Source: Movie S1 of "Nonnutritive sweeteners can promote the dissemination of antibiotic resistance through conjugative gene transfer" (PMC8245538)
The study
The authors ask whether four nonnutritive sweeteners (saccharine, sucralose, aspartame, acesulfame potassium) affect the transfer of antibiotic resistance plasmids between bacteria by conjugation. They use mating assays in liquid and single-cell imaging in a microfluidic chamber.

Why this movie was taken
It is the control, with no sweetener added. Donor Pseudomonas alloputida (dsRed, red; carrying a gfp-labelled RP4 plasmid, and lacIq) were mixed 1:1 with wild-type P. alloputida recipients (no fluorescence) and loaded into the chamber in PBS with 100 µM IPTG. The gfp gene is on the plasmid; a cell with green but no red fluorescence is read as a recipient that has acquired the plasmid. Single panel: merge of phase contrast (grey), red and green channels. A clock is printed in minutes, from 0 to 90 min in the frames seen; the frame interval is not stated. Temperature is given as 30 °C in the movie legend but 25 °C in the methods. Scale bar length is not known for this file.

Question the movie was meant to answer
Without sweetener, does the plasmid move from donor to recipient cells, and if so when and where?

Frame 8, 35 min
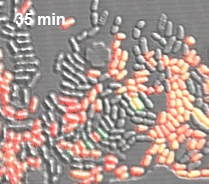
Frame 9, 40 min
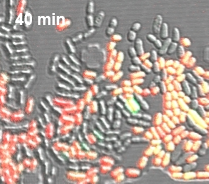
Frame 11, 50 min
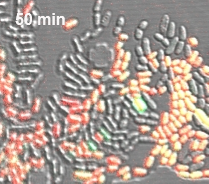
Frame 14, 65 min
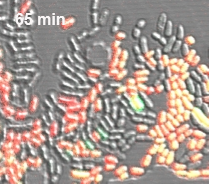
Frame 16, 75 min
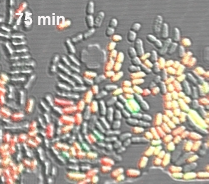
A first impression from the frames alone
One lone, weakly GFP-positive donor appears to sit between two probable transconjugants. Seen: from 35 min the second and third GFP-only recipients flank, or nearly flank, a single donor that stays dominated by dsRed. Both hold this arrangement to 90 min. Known: conjugation by RP4 needs close contact, and gfp in donors is repressed by LacIq. Inference: one donor may have served two neighbours in succession, so GFP level in a donor need not report its ability to transfer. Alternatives are one donor transfer followed by onward transfer from the new transconjugant, or delivery to the third cell from the short donor chain.

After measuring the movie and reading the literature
Two plasmid recipients probably had different donor neighbours
Two bacteria that turn green near one lone red donor do not flank it: one lies against it, while the other is always closer to a separate chain of donors and has an unlabelled cell in between, so the film gives no sign that one donor served both.

What cannot be tested comes first: the plasmid is not imaged, so no donor can be proved to have served any recipient. This report concerns one trio in one control film.

In the film, red donors carry a gfp-labelled RP4 plasmid and unlabelled recipients turn green on receiving it. The first reader saw two green-only cells on either side of one lone, weakly green donor and suggested that it may have served both.

The two green cells are real. Both rise from 3-5 units at 20 min to 23-24 at 35 min and 44-50 at 120 min, while unlabelled cells vary by 1.4, and they stay without red. The field jumps between 30 and 35 min, but donors lose apparent green there while these cells gain it. Green is first clear at 25 min in both, so there is no order; weak flickers from 10 to 30 min make the exact onset uncertain.

The arrangement is not as described. The upper-right cell touches, or nearly touches, the lone donor. The lower-left cell is closer to a neighbouring donor chain in 20 of 20 measurable frames (0.5-1.8 against 2.3-5.8 pixels), and a line from it to the lone donor crosses an extra cell, without clear red or green, in 25 of 25 frames, including those before clear green. The two adjacent pairs show no such cell in 25 of 25 frames. Against this, the gap to the lone donor is only 2.3-2.7 pixels in three frames near onset, so a tip contact is not excluded.

The lone donor's green is ordinary: 24th to 45th percentile of donor pixels. Donors in general yellow with time in both films. IPTG was present; whether it relieves LacIq here, or bleed contributes, is untested.

The best explanation is that the lower-left cell was served by the donor chain beside it (about 75%); a shared lone donor is about 12%. RP4's short mating pili favour close contact.

In Movie S2, no donor had two green neighbours within 3 pixels in any of four scored frames; at 6 pixels one did per frame, never the same pair, a weak test.

The source paper's Fig. 2a shows recipients turning green around a donor stack, and the paper counts them, without assigning donors in the passages read. One donor serving several neighbours is already shown for ICEclc in Pseudomonas putida, so nothing new is left standing.

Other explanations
(a) D served both T1 and T2: about 12%. For: T2-D gap only 2.3-2.7 px in three frames near onset; a tip contact cannot be excluded. Against: intervening cell in 25 of 25 frames, chain nearer in 20 of 20.
(b) Onward transfer between T1 and T2: about 3%. Against: on opposite sides of D, centres about 17.6 px apart (from a check coordinates), first clearly green in the same frame.
(c) From the earlier green cell T0, or plasmid already in T2 before 0 min, or another unseen source: about 10%. T0 is green by 15 min, but the chain lies between T0 and T2.
(d) Green is a display, focus or bleed artefact: <3% for T1/T2 as a whole; grey controls stay at G-B 0-5 while they reach 49-59 raw. The weak signal at frames 3-7 is less secure.

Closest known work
Nearest: PMC6561031 (passages opened): Pseudomonas putida ICEclc, LacI-CFP foci show nearly simultaneous transfers from one donor to different neighbouring recipients. Same event as claimed, with DNA tracking; differs in being an ICE, not RP4. Left as new: nothing shown; only an RP4 instance, which this film does not support. PMC8245538 (opened): same experiment, no per-donor attribution in the passages read. PMC7314908 (passages opened): RP4 between isogenic P. putida, >10% of recipients in 10 min, new transconjugants transfer onward; population RNA. PMC13434634 (passages opened): RP4 short mating pili. PMC9860721 (abstract only): RP4 re-transfer in bulk matings.

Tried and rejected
Registration to remove the field jump; edge gaps at two red thresholds and frame by frame; phase-trough test in all 25 frames with two touching pairs as comparison; onset order (none, and onset itself uncertain between frames 3 and 8); donor green rank of D (ordinary); scoring of Movie S2 for donors with two green neighbours (0 at 3 px; one non-persistent per frame at 6 px). The first S2 gap list was used only to locate objects, as green and red edges have haloes. Chance-contact null not run: unlabelled cells could not be segmented reliably in the merge.

